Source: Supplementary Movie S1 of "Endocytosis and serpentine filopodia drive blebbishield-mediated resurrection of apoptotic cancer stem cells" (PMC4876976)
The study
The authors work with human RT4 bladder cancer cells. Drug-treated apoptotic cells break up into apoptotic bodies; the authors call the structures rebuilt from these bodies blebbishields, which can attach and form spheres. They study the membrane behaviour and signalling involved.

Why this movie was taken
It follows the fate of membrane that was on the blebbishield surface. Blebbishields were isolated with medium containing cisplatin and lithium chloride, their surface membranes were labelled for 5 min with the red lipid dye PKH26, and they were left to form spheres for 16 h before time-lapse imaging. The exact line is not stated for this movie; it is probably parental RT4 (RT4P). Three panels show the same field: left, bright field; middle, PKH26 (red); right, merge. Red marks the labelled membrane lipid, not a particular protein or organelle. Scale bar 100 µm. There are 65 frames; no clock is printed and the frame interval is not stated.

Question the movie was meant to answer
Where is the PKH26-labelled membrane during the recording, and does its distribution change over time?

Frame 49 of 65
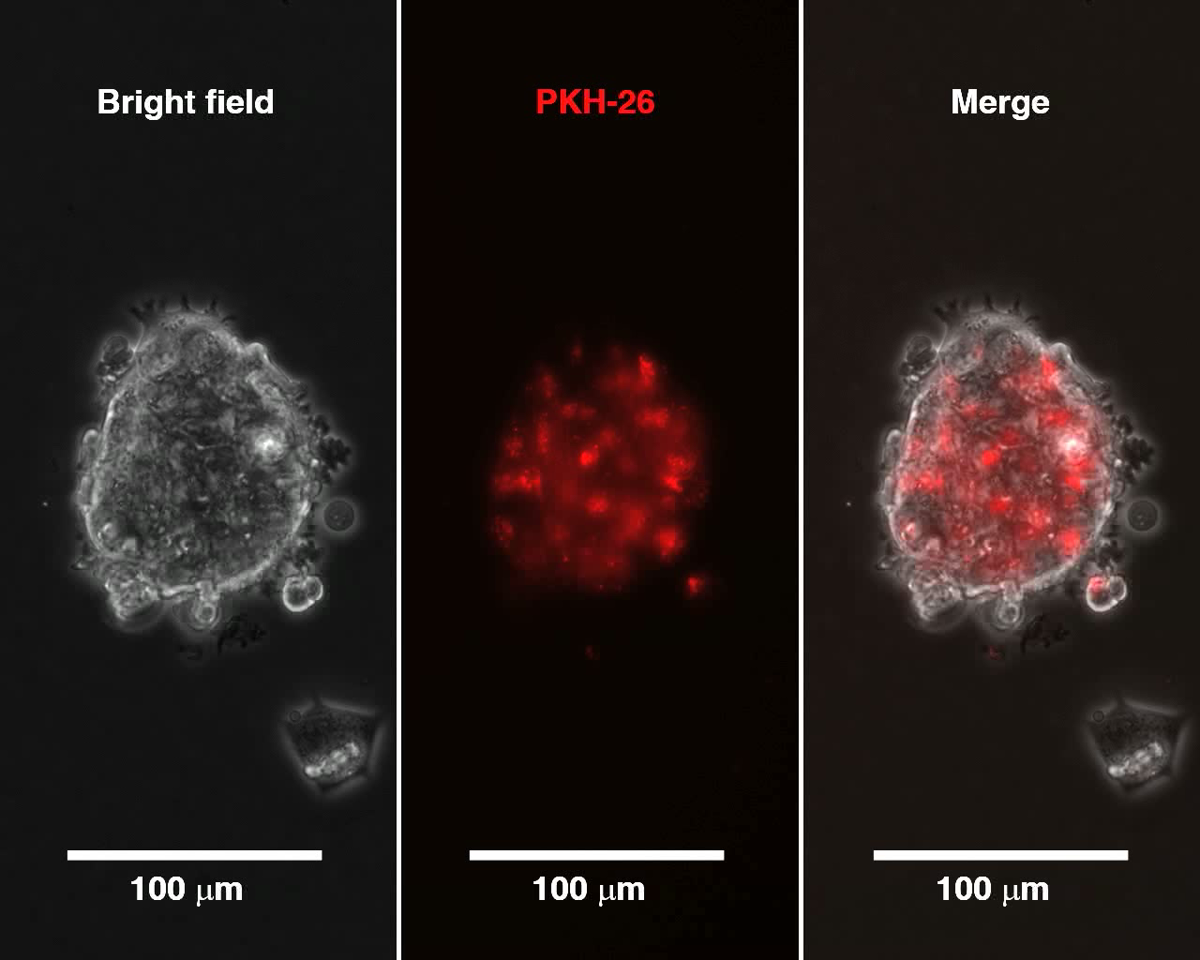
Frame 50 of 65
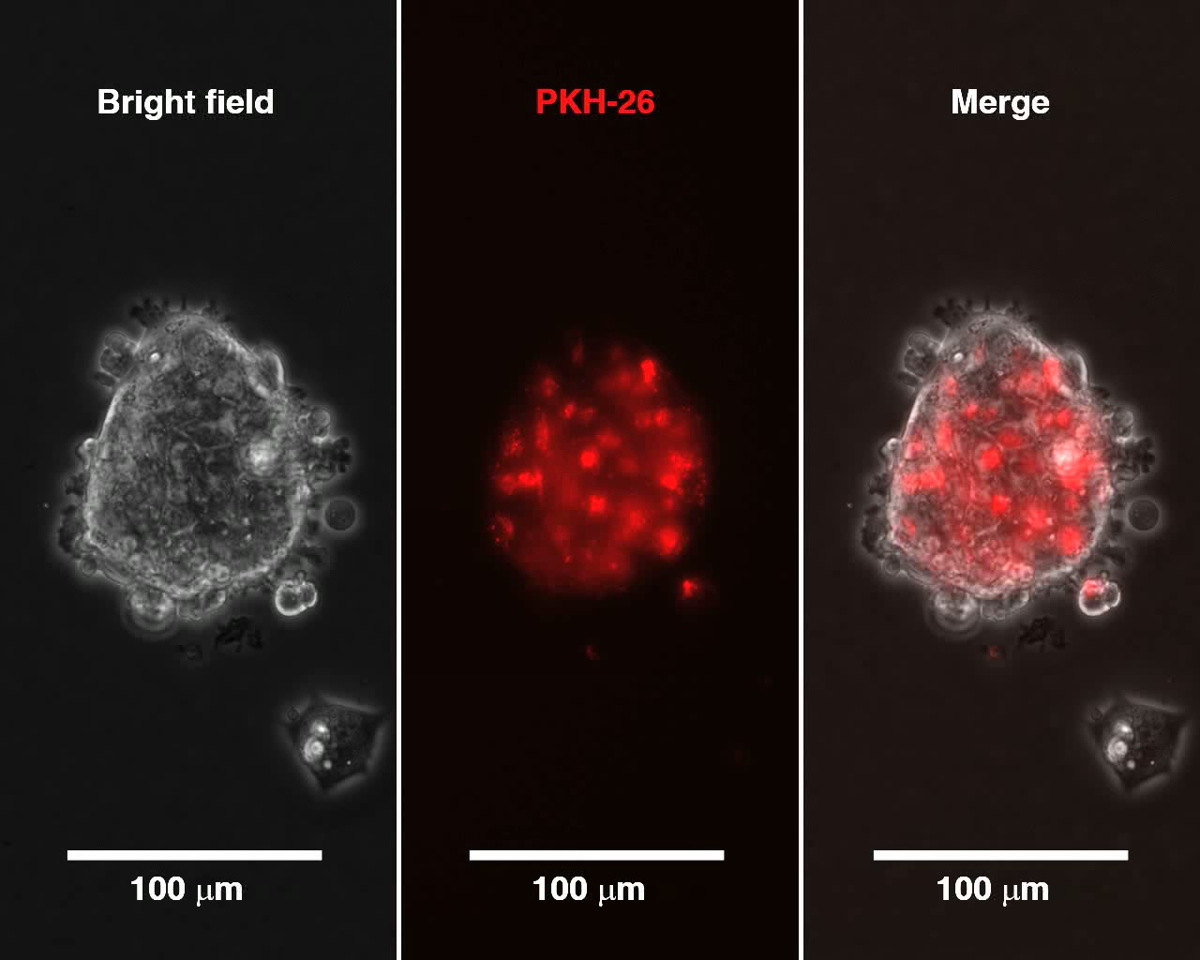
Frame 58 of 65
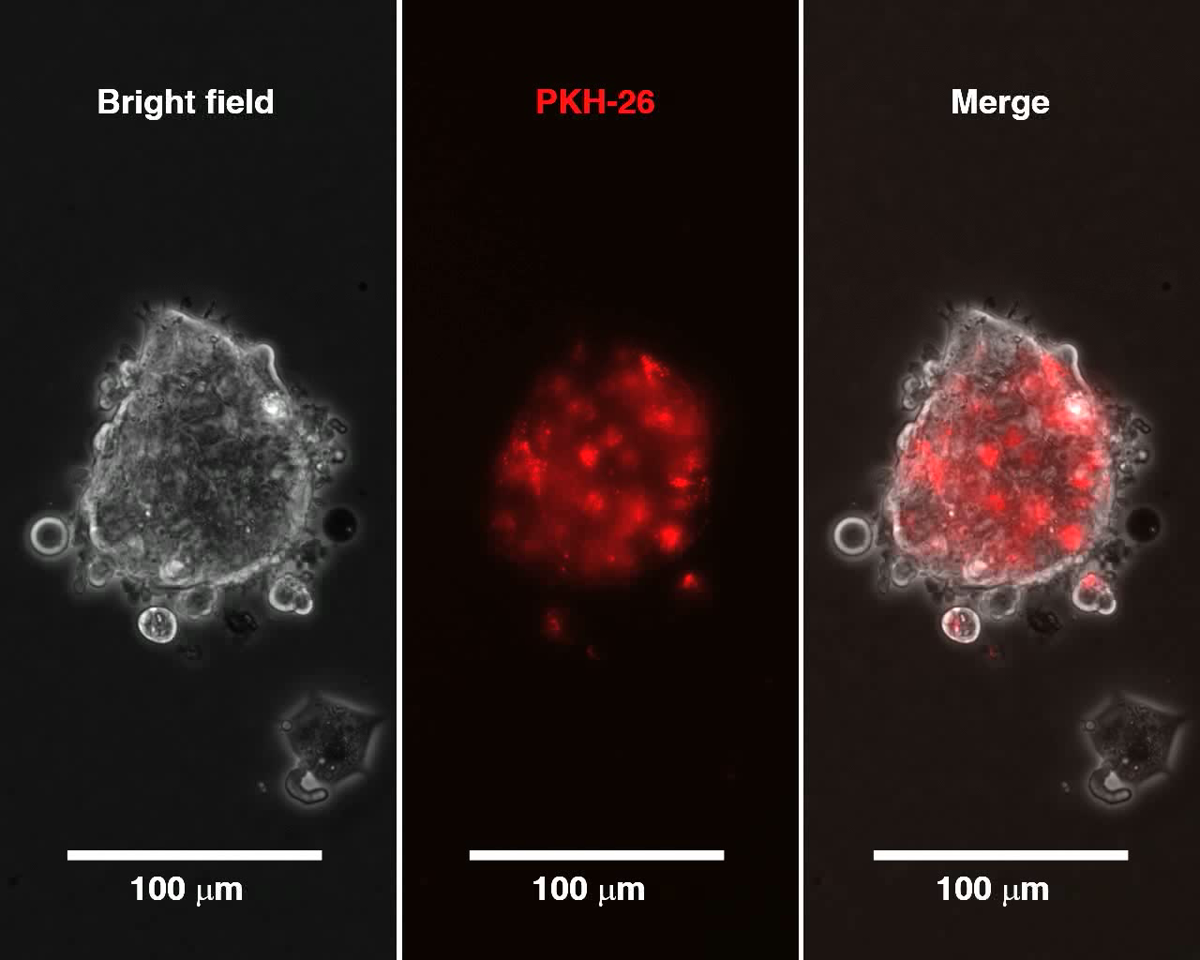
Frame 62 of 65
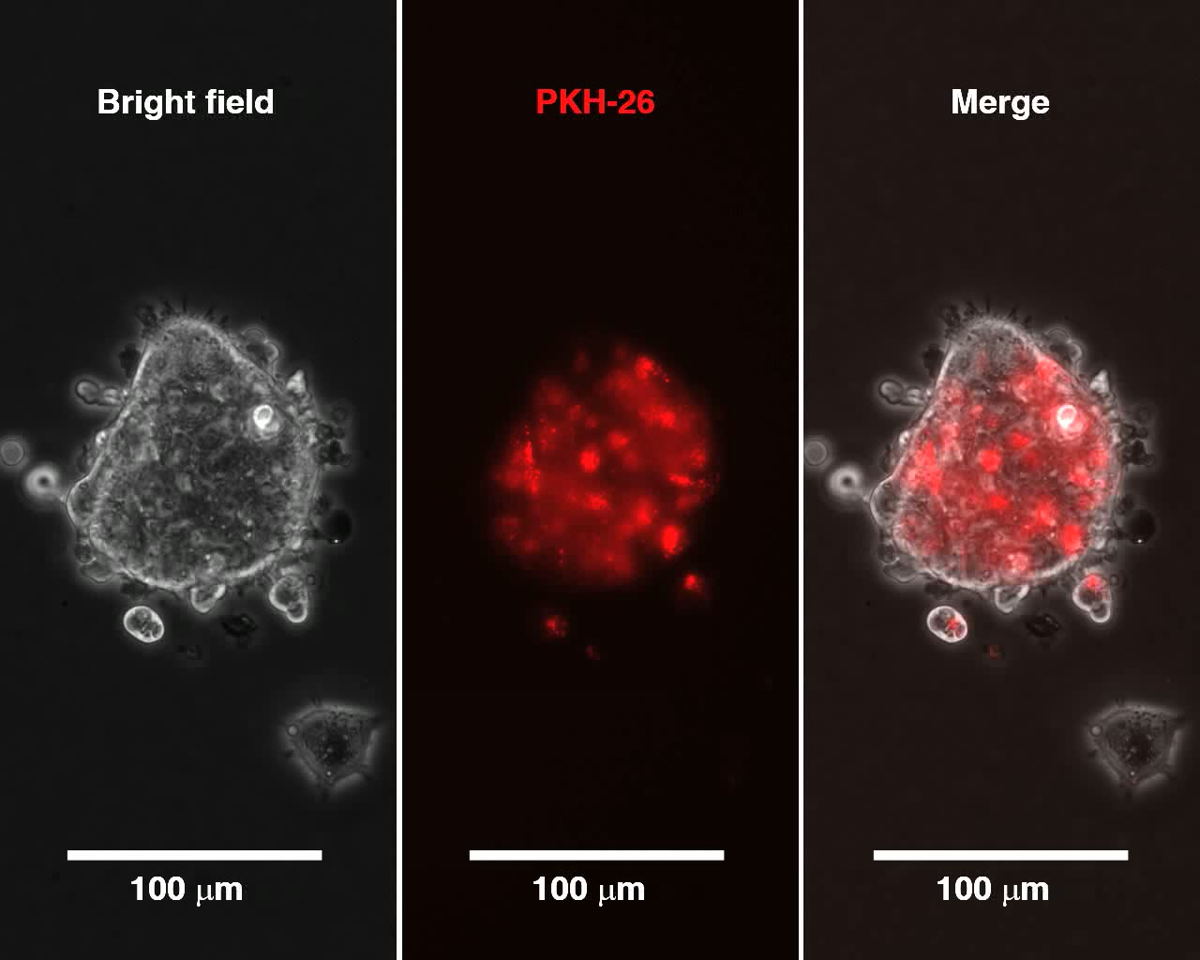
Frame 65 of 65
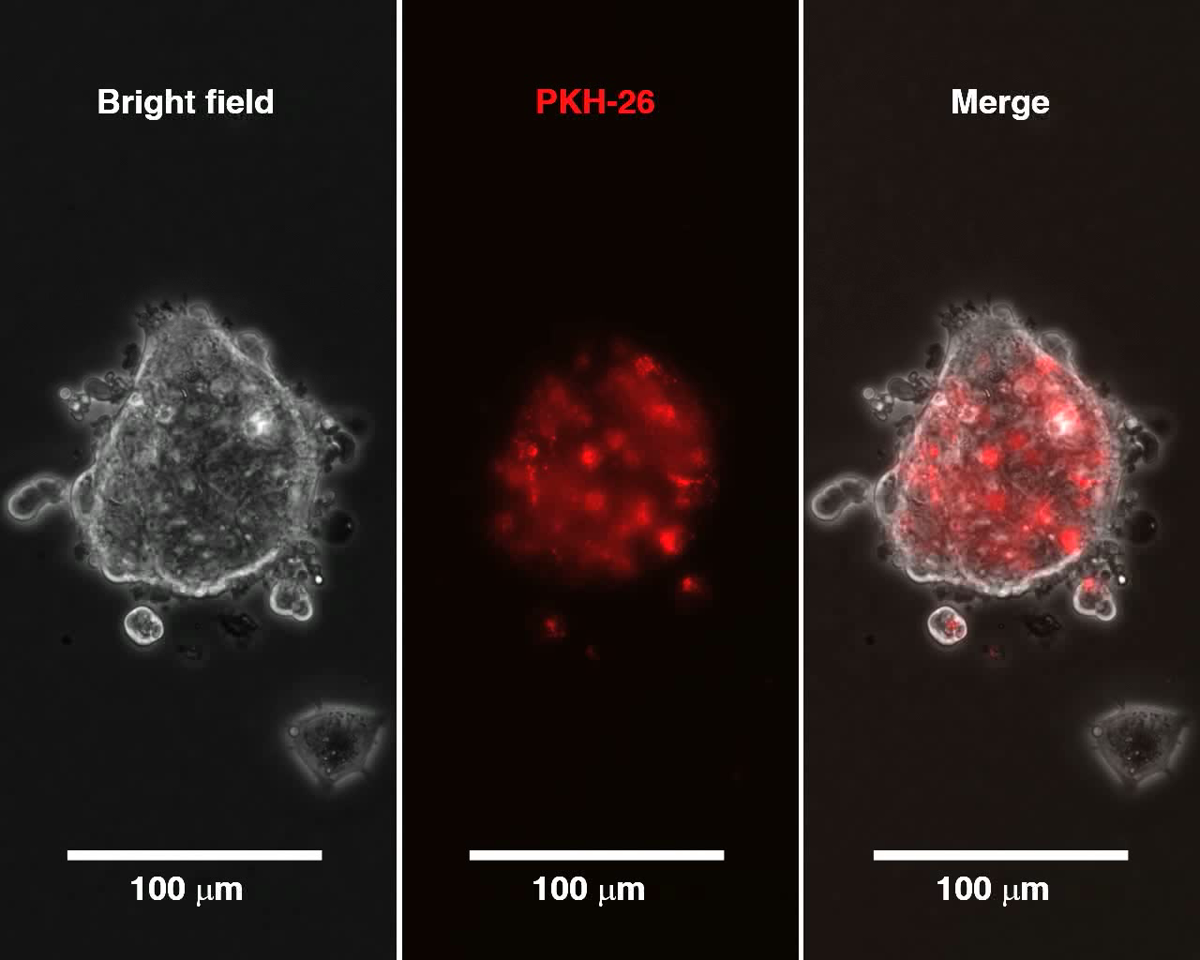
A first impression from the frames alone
Clear blister and granular, PKH26-positive lobe combine into one body that leaves the sphere carrying labelled granules. Frames: at 52-55 a clear blister sits beside a granular lobe containing labelled specks. By 57 one bright-rimmed round body about 15 µm across stands clear, with labelled granules inside its rim. It stays clear to 65, becomes oval, and its granules gather to one side. Knowledge: ordinary blebs retract or remain clear, and apoptotic bodies pinch off with enclosed organelles. Inference: the sphere may export a small cytoplast or whole blebbishield loaded with formerly surface membrane. It could be a seed for a new sphere, an extruded cell or a dying fragment. The background describes assembly into spheres, not release from them.

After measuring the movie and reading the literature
Dye-carrying round body leaves a tumour-cell sphere's edge
In the one dyed cancer-cell sphere filmed, two round, cell-sized bodies carrying dyed granules came to stand clear of its edge, which looks like loss of blebbing cells or large cell fragments, although whether they have a nucleus, are alive or are fully detached was not tested.

What could not be tested comes first: there is no nuclear, viability or depth information, the frame interval is unknown, and only one sphere carries the dye.

The flagged event is real. At frames 52-54 a clear blister sits at the lower edge beside a granular lobe. PKH26 is in the lobe (33-40 grey levels) and nearly absent from the blister (2-4). At 56 a single round body holds granules and dye, while the clear lobe left on the sphere is dark. The body stays off the edge to frame 65, 16-19 µm across, with 0.8-1.0% of the visible dye, slowly falling. It becomes oval and its dye gathers into an off-centre clump. A neighbouring clear ball shows no red, so optical spill is unlikely.

It happens twice in this sphere. A granular body at the right edge stands clear by frame 31 with about 1.6% of the dye, and later becomes two-lobed. Its link to red seen at that margin from frames 12-16 is by eye.

Where the lower body came from is less clear. A granular, weakly red, out-of-focus body sat at the lower-left edge from about 32 to 49. It may be the same object. Against that, no separate red is seen at frame 50, the blister is nearly dark, and the red lobe is continuous with the sphere in projection.

My preferred reading, at about 55%, is a blebbing cell or large fragment at the margin that refills its own bleb, rounds up and loosens. A freshly released, nucleus-free fragment is the main rival; published blebbisomes reach 20 µm and contain organelles. A visitor from the medium is also possible: in Movie S4 a granular body appears to drift in and ride a sphere's edge. A thin tether is not excluded, because brightness in the gap stays above background and the body barely moves after 60. Falling internal motion fits quieting or dying. Neither body spreads or grows, so seeding has no support.

The paper describes assembly and cites this movie for vesicle movement near the nucleus. Its Figure 3a shows single blebbishields with internal dye clumps, which such bodies resemble. Movie S4 has one comparable unlabelled edge event; the labelled cargo cannot be tested in any other movie.

Loss of blebbing cells or large fragments is a known kind of event. What remains as new is the setting: two bodies from one blebbishield sphere, with formerly surface membrane aboard. Nuclear and viability dyes with z-stacks, over many spheres, would decide it.

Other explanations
1. Anucleate, organelle-rich fragment freshly released (blebbisome-like cytoplast): about 20%. For: published size up to 20 µm, blebbing, enclosed granules, red lobe continuous with the sphere. Against: none decisive; no nuclear stain.
2. Cell or debris from the medium, or lying over the sphere, that rode the edge and moved off: about 15%. For: out-of-focus granular body at 32-49; in S4 a granular body apparently drifts in and rides a sphere's edge. Against: continuity of red with the sphere at 51-54, in projection only.
3. Long-necked bleb still tethered: about 8%. For: corridor brightness above background, and the body hardly moves after 60. Against: no visible neck or corridor red at 60-65.
4. Panel, compression or halo artefact: about 2%. Against: panels register at 401 px (r = 0.99); neighbouring clear ball dark in red.
Seeding of a new sphere: no evidence; 0 of 2 bodies spread or grew by frame 65, in a movie of unknown length.

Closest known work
Nearest opened: PMC11906356 (passages read): cells release blebbing, organelle-rich, nucleus-free vesicles up to 20 µm ('blebbisomes'). Same: size, blebbing, granular cargo. Differs: released from motile cells, and lack of a nucleus was shown; here the source is a blebbishield sphere and the nucleus is unknown. Left as new: only the setting, in one sphere.
PMC4979437 (passages read): same group, secondary necrosis of blebbishields; no release from spheres in those passages.
Abstracts or openings only, not opened: PMC4484459 (large oncosomes, 1-10 µm, shed from blebs; smaller); PMC6137025 (ovarian clusters detach as multicellular spheroids); PMC9465044 (apoptotic cell extrusion from breast acini); PMC6391022 (cytoplasm flows into inflating blebs, no detachment).

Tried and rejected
Automatic outlines failed first (a check lost body B and merged body A with the sphere; a check mis-boxed body B); those body numbers are discarded and replaced by a check. A check's internal-change values used a different circle; a check repeats them. Bleaching and brightness drift: whole-panel red falls and fluctuates, so body red is also given as a fraction. Bleed-through rejected with the clear ball. Compression blocks limit granule detail to a few µm. Continuous tracking of either body before it stood clear was not achieved; early identity is by eye.

